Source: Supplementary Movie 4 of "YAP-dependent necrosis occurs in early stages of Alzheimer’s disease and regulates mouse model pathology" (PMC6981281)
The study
The authors study whether, when and how neurons die in Alzheimer's disease, using mouse models, patient samples and human iPSC-derived neurons. One focus is YAP, a transcriptional co-regulator, and its relation to intracellular amyloid beta (Aβ).

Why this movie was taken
It belongs to a set following single live neurons. The cells are human iPSC-derived neurons, homozygous for the APP KM670/671NL mutation introduced by genome editing. They were electroporated with EGFP-YAPdeltaC (a neuronal YAP isoform) as neurosphere cells, then differentiated for 6 days; no drug treatment is mentioned. Red: NucRed, nucleus. Green: EGFP-YAPdeltaC; green over red can look yellow. Blue: BTA1, staining intracellular Aβ. The grey background appears to be transmitted light (not stated). Single panel. The methods give one image every 30 min for 36 h; the file has 71 frames, with no printed clock or scale bar. Which cell, if any, is the one analysed in the paper is not marked.

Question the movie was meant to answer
Where are YAPdeltaC and intracellular Aβ in a neuron over time, and do their distribution, their intensity or the cell's shape change?

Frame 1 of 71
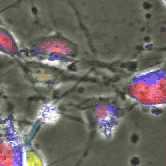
These are human neurons six days into differentiation, with cell bodies linked by a mesh of thin neurites. Both APP copies carry the Swedish mutation, known to favour β-secretase cleavage and so raise Aβ production, some of which stays inside the cell. YAP normally shuttles between cytoplasm and nucleus, where it works with TEAD factors on growth and survival genes; YAPdeltaC is a truncated neuronal form, linked in other work to protection from slow neuronal death. The experiment asks whether intracellular Aβ and YAPdeltaC change places or amounts as a neuron lives on or fails.

At the start, Aβ already sits beside the nucleus in several neurons: BTA1 forms a thick cap against one large NucRed-positive nucleus and smaller patches along others, probably in perinuclear endosomes, lysosomes or secretory membranes. YAPdeltaC is mosaic, as expected after electroporation. Its clearest expresser lies partly out of view, and there EGFP overlaps NucRed strongly, so much of the YAPdeltaC is nuclear. A neurite-like process next to that cell carries EGFP and BTA1 together, though whether it belongs to the cell is unclear. A fainter patch with EGFP and NucRed, inside a flat outline among the neurites, may be the nucleus of a second, weaker expresser. A rounded, refractile body speckled with BTA1 may be a stressed or dying cell, but one frame cannot show that; a ragged refractile piece with BTA1 adjoins a NucRed-positive soma and may be its tail.

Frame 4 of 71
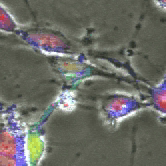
The neurons are migrating and remodelling their neurites over about 1.5 h, and none clearly dies. The brightest YAPdeltaC neuron comes further into view, and EGFP now runs unbroken from its soma into the process containing BTA1, so that process probably belongs to it. EGFP still overlaps NucRed, with a fainter rim that is probably perinuclear cytoplasm: YAPdeltaC is in both compartments, with no clear shift between them.

The faint EGFP–NucRed patch seen at the start dims almost to nothing and then strengthens, keeping its flat outline, so it is probably the nucleus of a second, weaker YAPdeltaC neuron whose signal sits near the display threshold. By the last frame a stretch with EGFP and BTA1 bridges from the refractile body to this neuron. The bright neuron's process may have reached it, or faint signal in both cells crossed the threshold. The refractile body moves with the process and stays round, so it may be a swelling or an attached cell.

The neuron with the ragged refractile piece draws into a spindle. Its NucRed-positive soma was there from the start and its BTA1 gathers into a juxtanuclear cap on the side facing its large neighbour, while the refractile piece trails behind as a tail.

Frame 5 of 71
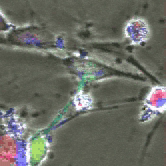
The neurons keep migrating and pulling their neurites apart over this half hour, and that mostly redefines which cell holds the Aβ. The process from the YAPdeltaC-bright neuron splits into two strands: one carries EGFP past the refractile body, the other carries BTA1 into a dark neurite heading toward the cell opposite. At least part of the Aβ assigned earlier to the EGFP process therefore probably belongs to a separate, touching neurite.

The spindle-shaped neuron has left its place, and a rounded NucRed-positive soma with BTA1 now sits where its neighbour was, trailing a BTA1-containing remnant. It probably moved forward, led by its Aβ-rich side, though it could have been swapped with its neighbour. A second rounded, BTA1-speckled cell has moved into view; rounding alone does not show death.

The bright soma shows less NucRed relative to EGFP, but NucRed also fades in other cells, so this is not evidence of YAPdeltaC relocation.

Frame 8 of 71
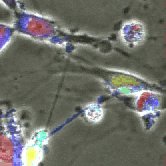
The YAPdeltaC-bright neuron withdraws its arm. Its process first comes free of the cell it was touching, ends in a blunt EGFP-bearing tip, then thins within about half an hour to a filament without detectable EGFP. EGFP now fills a rounded soma and a swelling at the process base. Much of the cytoplasm probably drained back along the shaft. The swelling could precede nuclear movement in a migrating neuron, or be early stress; NucRed still overlaps EGFP, so YAPdeltaC has not visibly left the nucleus.

The release separates the two YAPdeltaC cells. The second neuron, whose nucleus was faint until now, glides toward the cell opposite as its NucRed and EGFP both strengthen. Its YAPdeltaC is nuclear, plus a compact patch beside its Aβ; close contact is suggestive, but does not show binding.

The separate BTA1-positive neurite persists and pulls straight, with the refractile body beside it. The opposite cell advances to meet the second neuron, its Aβ cap facing away.

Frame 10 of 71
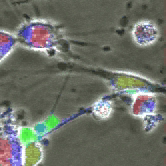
The YAPdeltaC-bright neuron pushes cytoplasm back into its process while its nucleus stays behind. The EGFP-filled swelling lengthens along the thin filament's axis, and two bright NucRed-free lobes flank a patch where EGFP and BTA1 overlap. This fits the swelling that precedes nuclear movement in other migrating neurons; stress-induced swelling remains possible. YAPdeltaC now looks brighter in these cytoplasmic lobes than over the nucleus, which still carries EGFP and NucRed. Some export is possible, but the soma has also lost its bright refractile halo, which would dim its nuclear overlay. The EGFP/BTA1 patch may be shared Aβ membranes or the adjacent BTA1-positive neurite overlapping it.

The neuron with the Aβ cap near the opposite edge of the mesh withdraws its long process. Beads on it rush toward the soma in the first half hour, then slow, as the rounded BTA1-speckled cell shifts the other way; a link under tension probably gave way. The soma shortens, but its nucleus and polarized Aβ cap persist. The second YAPdeltaC neuron barely changes.

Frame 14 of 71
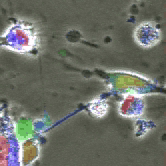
The neuron with the Aβ cap breaks free of the mesh and rounds up. Its soma first only shortens, then in the last hour slides away toward its departing neighbour; the large bead on its old process parts from it and recoils the other way, so the link was probably under tension. Its NucRed area shrinks beside a thickened refractile rim: rounding or tilting could do this, and condensation is not established. The second YAPdeltaC neuron pulls its long process in, and cytoplasm with EGFP and BTA1 collects at the process base. A faint EGFP-bearing tip left near the break may be one of its thinner neurites.

The bright neuron's process extension reverses: its outer lobe drains while the inner one broadens. The shared patch loses EGFP but keeps BTA1, so the two were not firmly joined there. Nuclear EGFP falls steadily against NucRed, while the second neuron's nucleus shows little such change. That strengthens the case for YAPdeltaC leaving this nucleus, though focus or cell shape could contribute.

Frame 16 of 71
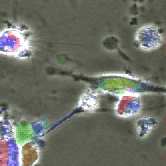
The second YAPdeltaC neuron turns its withdrawal around. It rebuilds a thick process on the side it had just pulled in, which lengthens first, then swings and ends in a blunt tip by the last frame. Its soma narrows and its nucleus slides the same way, consistent with migration led by that process. Its nuclear EGFP now dominates over NucRed, but because NucRed dims by about a fifth while EGFP brightens by a similar amount as the soma narrows, so this is not clear YAPdeltaC import. Aβ stays beside the nucleus.

The refractile body moves with this neuron and the BTA1-positive strand between them disappears, probably shortened or taken up against the soma. The large bead keeps travelling away from the departing Aβ-capped neuron for an hour while slowing. Elastic recoil would have finished much sooner, so active retraction or drag by a still-attached neurite is more likely than the recoil I proposed.

In the original bright neuron, the EGFP-rich lobe and EGFP-poor nucleus mostly persist, so the uneven distribution is lasting. The Aβ-capped neuron keeps its NucRed and Aβ at the edge of view.

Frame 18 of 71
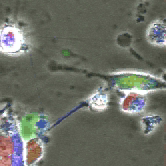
The second YAPdeltaC neuron now moves away from its blunt-tipped process, so migration led by that process, as I proposed, looks wrong. Relative to its neighbours, its soma advances toward the opposite process while the blunt tip lags, leaving a longer, thinner trailing process. The refractile body follows more slowly, joined by a thin BTA1-bearing strand, and the BTA1-positive neurite behind it lengthens; the neuron is probably towing both. Its YAPdeltaC remains largely nuclear, with EGFP at both cytoplasmic ends.

In the original bright neuron, nuclear EGFP falls to about half its share against NucRed while the cytoplasmic lobe stays bright, again favouring net loss of nuclear YAPdeltaC. Beside the lobe, BTA1 gathers into a compact spot with little EGFP.

The Aβ-capped neuron, still at the edge of view, rounds up sharply over this hour, its refractile rim thickening and its NucRed and BTA1 areas shrinking, with fine filaments remaining nearby. Detachment or early death is possible, but the bright rim may hide fluorescence, and I see no rupture.

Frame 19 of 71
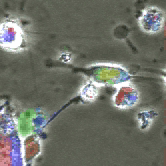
The second YAPdeltaC neuron throws its soma and nucleus forward by a little under half a cell-body length, toward its blunt-tipped process. That tip hardly moves against the other cells, so the process shortens as the nucleus approaches and thin fibres are drawn out behind. My last note dropped the idea of migration led by this process too soon: a pause or backward step, then a nuclear jump, fits saltatory neuronal migration, probably powered by actomyosin and microtubule motors. YAPdeltaC stays mainly nuclear, while most Aβ now sits in a cap behind the nucleus, overlapping some EGFP. NucRed recovers against EGFP, so its earlier dimming was probably optical.

The refractile body follows partway, and its BTA1-positive neurite bows slightly, suggesting less tension. The faint EGFP-bearing tip nearly loses its EGFP, with a refractile granule appearing beside it: possibly a degenerating neurite fragment.

The original neuron keeps its EGFP-rich lobe and EGFP-poor nucleus. The rounded Aβ-capped neuron retains NucRed and Aβ, so it has not visibly ruptured.

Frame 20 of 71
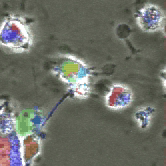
The second YAPdeltaC neuron makes another large forward jump, supporting saltatory migration. Its nucleus travels most of a cell-body length to the site of the old blunt tip, largely using up the leading process. The rear fibres lose their visible link to the far cell, and a flattened patch now lies close behind, probably the released trailing end drawn in. Contraction at the rear could drive both. YAPdeltaC remains nuclear; Aβ stays behind the nucleus in a smaller cap with stronger EGFP overlap, which crowding in the shortened soma could explain. The refractile body presses against this soma, and the BTA1-positive neurite shortens and straightens.

The rounded Aβ-capped neuron re-spreads into an angular shape, its NucRed and BTA1 areas enlarging. Its rounding was therefore at least partly reversible, weakening my early-death reading.

The original neuron keeps its uneven YAPdeltaC distribution, but its lobe shows a small EGFP-poor spot, possibly a vacuole or an overlying granule.

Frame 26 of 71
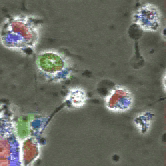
The second YAPdeltaC neuron finishes its jump and settles. Its soma advances quickly for the first hour, pulling clear of the refractile body, then stops near the Aβ-capped neuron. There the nucleus broadens into a smooth oval and the soma loses much of its refractile rim, as expected if the cell flattens. EGFP still fills the nuclear area. EGFP and NucRed both look dimmer there, probably because a flatter nucleus spreads the signal, so I would not call this YAPdeltaC export. The Aβ spreads into a crescent behind the nucleus and loses much of its EGFP overlap, supporting crowding over stable binding.

The refractile body follows only briefly, then drifts back as its neurite bows and loses detectable BTA1, suggesting relaxed tension.

The Aβ-capped neuron spreads further, with an elongated nucleus and intact Aβ cap, again arguing against early death. In the original neuron the EGFP-rich lobe narrows, while nuclear EGFP reaches a low level early and then stays there: most of its loss from this nucleus is over by about 10 h. A phase-dark balloon beside another BTA1-positive neuron enlarges; it may be a swelling bleb, but its origin is unclear.

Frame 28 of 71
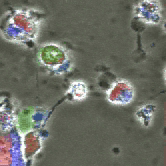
The phase-dark balloon of the neuron beside the refractile body changes inside more than it shrinks, while that neuron's nucleus and Aβ cap barely change. In the first half hour its grey part pales, leaving a pale area framed by a dense spot on one side and a dark band on the other; the dark area falls by only about a quarter. A dark speck, first well away, arrives beside it at the same time and may be a retracting process tip, so part of the new edge may be that process laid against the balloon. Dilution or clearing of the contents would fit, as would a flattened, growth-cone-like sheet thinning; the cell shows no visible rupture.

The refractile body now shows a persistent NucRed patch, favouring a small rounded cell, living or dying, over a neurite swelling. Its neurite thins and straightens, suggesting tension is returning.

The second YAPdeltaC neuron stays put with its YAPdeltaC nuclear, and its Aβ gathers from a crescent into a more compact patch with little EGFP. In the original neuron the YAPdeltaC-rich lobe broadens again, so its earlier narrowing was reversible; its nucleus remains EGFP-poor.

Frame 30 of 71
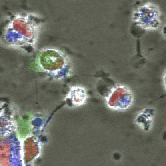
The second YAPdeltaC neuron, until now settled, spreads cytoplasm outward on the side of its nucleus away from the Aβ cap. Its thin EGFP-bearing rim widens over the first half hour, then becomes a ragged fan by the end, with no thick process visible beneath it. This is probably a flat, actin-driven lamella, perhaps the start of a new leading process; a spreading bleb is less likely given its uneven edge. EGFP still fills most of the nucleus, but it dims there by about a quarter, and NucRed shows more strongly along the side near the Aβ. Some YAPdeltaC could be moving out into the new protrusion, yet flattening or focus could also dim the nucleus, and nuclear export is not established. The Aβ stays beside the nucleus and does not enter the fan.

The original neuron keeps its EGFP-rich lobe, now with a short pointed extension, beside an EGFP-poor nucleus. The paled balloon stays attached while its dense spot softens, and the neighbouring nucleus and Aβ cap remain intact. The refractile body keeps its small NucRed patch, neither recovering nor rupturing.

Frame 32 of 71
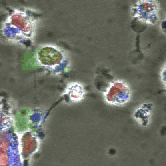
The second YAPdeltaC neuron keeps pouring cytoplasm into its protrusion. The ragged fan extends mainly in the first half hour, then fills into a broad, evenly EGFP-bearing lobe that barely lengthens further. I called a bleb less likely because of the uneven edge, and that argument no longer holds: a smooth, fluid-filled bleb now competes with a spreading lamella, although pixel blocks hide the true outline. Its low transmitted-light contrast suggests something thin, but does not settle this.

The nucleus keeps strong, now more even EGFP–NucRed overlap. Its NucRed strengthens while its EGFP hardly changes over this hour, so protrusion filling need not drain the nucleus at every step. Aβ stays at the opposite pole, beside a small EGFP-bearing spot that persists, perhaps rear cytoplasm.

The original neuron's YAPdeltaC-rich lobe broadens and loses its point, while its nucleus stays EGFP-poor. Near the refractile body, the paled balloon persists and its neighbour's nucleus bends around an intact Aβ cap, with no visible rupture.

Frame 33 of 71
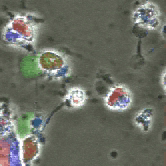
The second YAPdeltaC neuron inflates its protrusion into a rounded balloon. In half an hour the squarish lobe gains a little area and a smooth, convex edge while staying pale in transmitted light. This now favours a fluid-filled bleb, pushed out by cytoplasmic pressure where membrane separates from the actin cortex, over the lamella I first proposed; a flat, rounded lamella is not excluded. The nucleus keeps its oval shape and size but shifts from EGFP-dominated toward NucRed, especially on the side away from the lobe. The neuron thus begins to resemble the original one, with its EGFP-rich lobe and EGFP-poor nucleus, so some YAPdeltaC may be leaving, though one frame cannot establish that. Aβ stays at the opposite pole, outside the balloon, as the small EGFP spot beside it shrinks.

The BTA1-speckled cell above the dark balloon and stalk shows less NucRed, but this signal comes and goes among its refractile granules from frame to frame, so it says nothing about death. Near the refractile body, the paled balloon rounds slightly and its dense spot disperses.

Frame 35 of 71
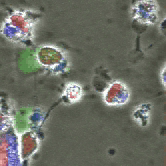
The second YAPdeltaC neuron goes on inflating its balloon slowly: the EGFP-filled area grows by about a tenth over this hour and neither bursts nor retracts. In other cells a bleb expands for tens of seconds and retracts within 1–2 min (PMC4632591), so this is either a bleb whose actin cortex has not rebuilt or, still possible, a flat cytoplasmic sheet. EGFP and NucRed stay about equal across the nucleus, with no return to the earlier EGFP-dominated state. The shift in my last note is therefore lasting, which favours net loss of nuclear YAPdeltaC as the balloon fills. The small EGFP spot beside the Aβ returns, and Aβ stays at the opposite pole.

The original neuron keeps its EGFP-rich lobe and an EGFP-poor nucleus. That nucleus looks more tapered, but its balance of EGFP and NucRed varies only within its usual frame-to-frame scatter.

The neuron beside the refractile body brings its paled balloon into broad contact with its soma, with the dark area partly recovering, and its bent nucleus straightens next to intact Aβ. Renewed filling or spreading of that protrusion is likelier than a dead remnant. The refractile body keeps its NucRed patch, without recovery or rupture.

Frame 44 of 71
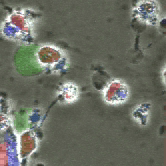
The second YAPdeltaC neuron swells further and loses nuclear YAPdeltaC. Over about 4.5 h its balloon grows by about half into a large smooth dome, nearly all in the first 3 h, while its soma stays put. Hours of inflation suggest failing volume control or a membrane no longer held by its cortex; a flat sheet is now less likely. Swollen endoplasmic reticulum, a feature of TRIAD necrosis in Huntington's disease neurons (PMC5341362), could contribute, but EGFP fills the dome evenly, as cytoplasm would, and no ER marker is present here. Its nucleus passes progressively from mixed EGFP–NucRed to mostly NucRed, the EGFP share falling to about a third, and shrinks slightly. EGFP over the balloon hardly dims meanwhile, so bleaching is not enough to explain it. Export or leakage into the balloon would, though thinning of the nucleus could contribute. Aβ stays at the opposite pole, so the balloon is not an Aβ store.

The original neuron keeps the same EGFP-rich lobe and NucRed-rich nucleus. Beside the refractile body, the neighbour's protrusion gradually rounds into a smooth-edged balloon, favouring swelling over spreading. Migration has nearly stopped across the field, consistent with shared stress, but no cell visibly ruptures.

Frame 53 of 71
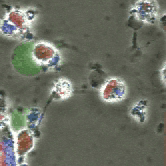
The second YAPdeltaC neuron stops inflating while the rest of the cell shrinks: over about 4.5 h its balloon gains little area, but its soma draws in and its nucleus becomes smaller and rounder. With volume control probably failing, this fits early nuclear condensation, although a tilted or thicker nucleus would look similar. The nucleus loses more than half of its remaining EGFP relative to NucRed. EGFP dims by only about 5% in its balloon and in the original neuron's lobe, and NucRed does not clearly brighten in neighbours, so bleaching or a field-wide staining change explains this poorly; continued loss of nuclear YAPdeltaC is likelier. The original neuron's nucleus, already EGFP-poor for hours, shows no sustained further change. The balloon's retained EGFP also argues against membrane rupture. Aβ stays at the opposite pole, its patch tightening as the soma shrinks.

The refractile body keeps only a sliver of NucRed and fewer BTA1 specks among coarse granules, which favours a dying cell, though its glare may hide signal. Its neighbour's balloon, nucleus and Aβ cap persist, and no neuron resumes migration.

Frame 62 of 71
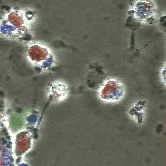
The second YAPdeltaC neuron most likely loses membrane integrity and dies by necrosis. For about 3.5 h its balloon keeps roughly the same outline and stays EGFP-filled, though dimming slowly and retreating on the soma side as the refractile soma rim encroaches. Then, between 29.5 and 30 h, within a single half-hour interval, EGFP falls below detection there while a faint round ghost remains in place. Retraction would have removed that outline, so the membrane probably became permeable and let soluble EGFP-YAPdeltaC escape. The original neuron's lobe dims just as slowly before this but keeps its EGFP through it, arguing against bleaching or a display change as the cause of the sudden loss.

The nucleus is already mostly NucRed, with a small residue of EGFP, and becomes almost purely NucRed with the loss, so its last YAPdeltaC probably leaked out rather than being exported. It also enlarges slightly at that moment instead of shrinking, which weakens my early-condensation reading. Aβ remains beside the nucleus, as expected if it is held in membranes or aggregates, although its detectable patch has shrunk by about half as BTA1 fades across the field.

The original neuron's nucleus stays EGFP-poor without visible rupture. The Aβ-capped neuron and the neuron beside the refractile body keep their nuclei and Aβ.

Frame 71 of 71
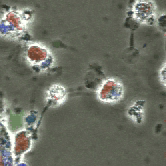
The second YAPdeltaC neuron stays as an immobile remnant, supporting its probable necrosis. Over 4.5 h, EGFP returns to neither the soma nor the balloon, whose outline fades into faint texture, as expected if a ruptured membrane slowly breaks up. The nucleus remains almost purely NucRed and in one smooth piece; that lack of fragmentation or strong shrinkage argues against classical apoptosis. Aβ keeps its place beside the nucleus, so it did not follow YAPdeltaC into the balloon or vanish with it; its weakening BTA1 matches the fading elsewhere.

The original neuron has held its EGFP-poor nucleus since about 10 h without bursting: its YAPdeltaC-rich lobe persists, though slowly dimming, so losing nuclear YAPdeltaC does not by itself mean rupture here. Whether that loss drives the swelling or only accompanies it cannot be told from these two cells.

The refractile body keeps its size and a sliver of NucRed, so its fate stays open. The neighbour's balloon loses definition while its nucleus persists, and the Aβ-capped neuron keeps its nucleus and Aβ. No neuron resumes migration.

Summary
These APP-mutant neurons carry Aβ beside their nuclei, while transfected YAPdeltaC occupies nucleus and cytoplasm. From 0 to about 10 h the neurons migrate, pull neurites apart and break links. The original YAPdeltaC neuron withdraws its process; from about 4.5 h EGFP fills a cytoplasmic lobe while its nucleus loses EGFP, a loss mostly complete by 10 h. The second YAPdeltaC neuron keeps YAPdeltaC nuclear while its nucleus jumps forward at about 9–9.5 h; it then settles. A protrusion opens at about 14.5 h and by 16 h is a rounded, EGFP-filled balloon. It grows until about 20–21 h and then nearly stops, while the nucleus loses EGFP steadily from about the time the protrusion opens. Between 29.5 and 30 h balloon and soma lose EGFP in a single interval, leaving a faint ghost, so the membrane probably ruptured and the neuron died by necrosis. At 35 h its nucleus remains in one piece, with Aβ beside it. The original neuron keeps its EGFP lobe, dimmer, without rupturing.

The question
Partly answered. YAPdeltaC redistributes: the second neuron's nuclear EGFP, relative to NucRed on the displayed overlay, is about 2.7 at frame 26, 1.0 at 33, 0.4 at 44, 0.15 just before rupture and 0.05 after it. The original neuron falls earlier, from about 1.1 at frame 11 to 0.1 at 22, and then stays flat. Intracellular Aβ stays beside the nucleus, and in the second neuron at the pole away from the balloon; its patch changes shape, and overlap with EGFP comes and goes. Shape changes clearly, from migrating cell to balloon to remnant (frames 14, 26, 33, 44, 62, 71). Intensities are less certain: EGFP dims gradually in the original lobe and BTA1 fades in several cells, and focus, thickness and compression affect the overlays. The nuclear loss outpaces that gradual dimming and the rupture is abrupt, so bleaching alone explains neither. Aβ binding of YAPdeltaC, or its causing the loss, is not shown.

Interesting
1. The balloon lasts about 15 h before apparent rupture, against 1–2 min for retraction of an ordinary bleb (PMC4632591). This could mean failed volume control, a lost membrane–cortex link, or swollen endoplasmic reticulum, as in TRIAD necrosis of Huntington's disease neurons, whose nuclei stay nearly normal and uncondensed (PMC5341362). Even EGFP filling suggests cytoplasm, but no ER marker is present here. I am fairly sure of swelling, unsure of cause. In a companion movie of heterozygous neurons a similar EGFP-filled lobe survives at least 25 h, so rupture is not inevitable on this timescale. An ER marker with EGFP, a membrane-impermeant dye and osmotic manipulation would test it. A BTA1-positive neighbour without detectable EGFP also balloons, so visible YAPdeltaC expression may not be required.

2. In both YAPdeltaC neurons nuclear EGFP begins to fall as the EGFP-filled lobe forms, yet only one ruptures, about 15 h later. Nuclear YAPdeltaC loss may be an early step that does not commit the cell to immediate death, or the original cell may simply be slower; the loss may also be a consequence of swelling. Confidence is moderate, from two cells. Blocking nuclear export, or forcing YAPdeltaC into the nucleus, then measuring swelling and survival would test it.

3. The second neuron's swelling follows the end of migration and the loss of neurite links. Detachment could lower adhesion or tension signals, which regulate YAP in other cells. This is only a temporal order, so confidence is low. Cutting single neurites by laser or varying substrate adhesion while tracking nuclear YAPdeltaC would test it.

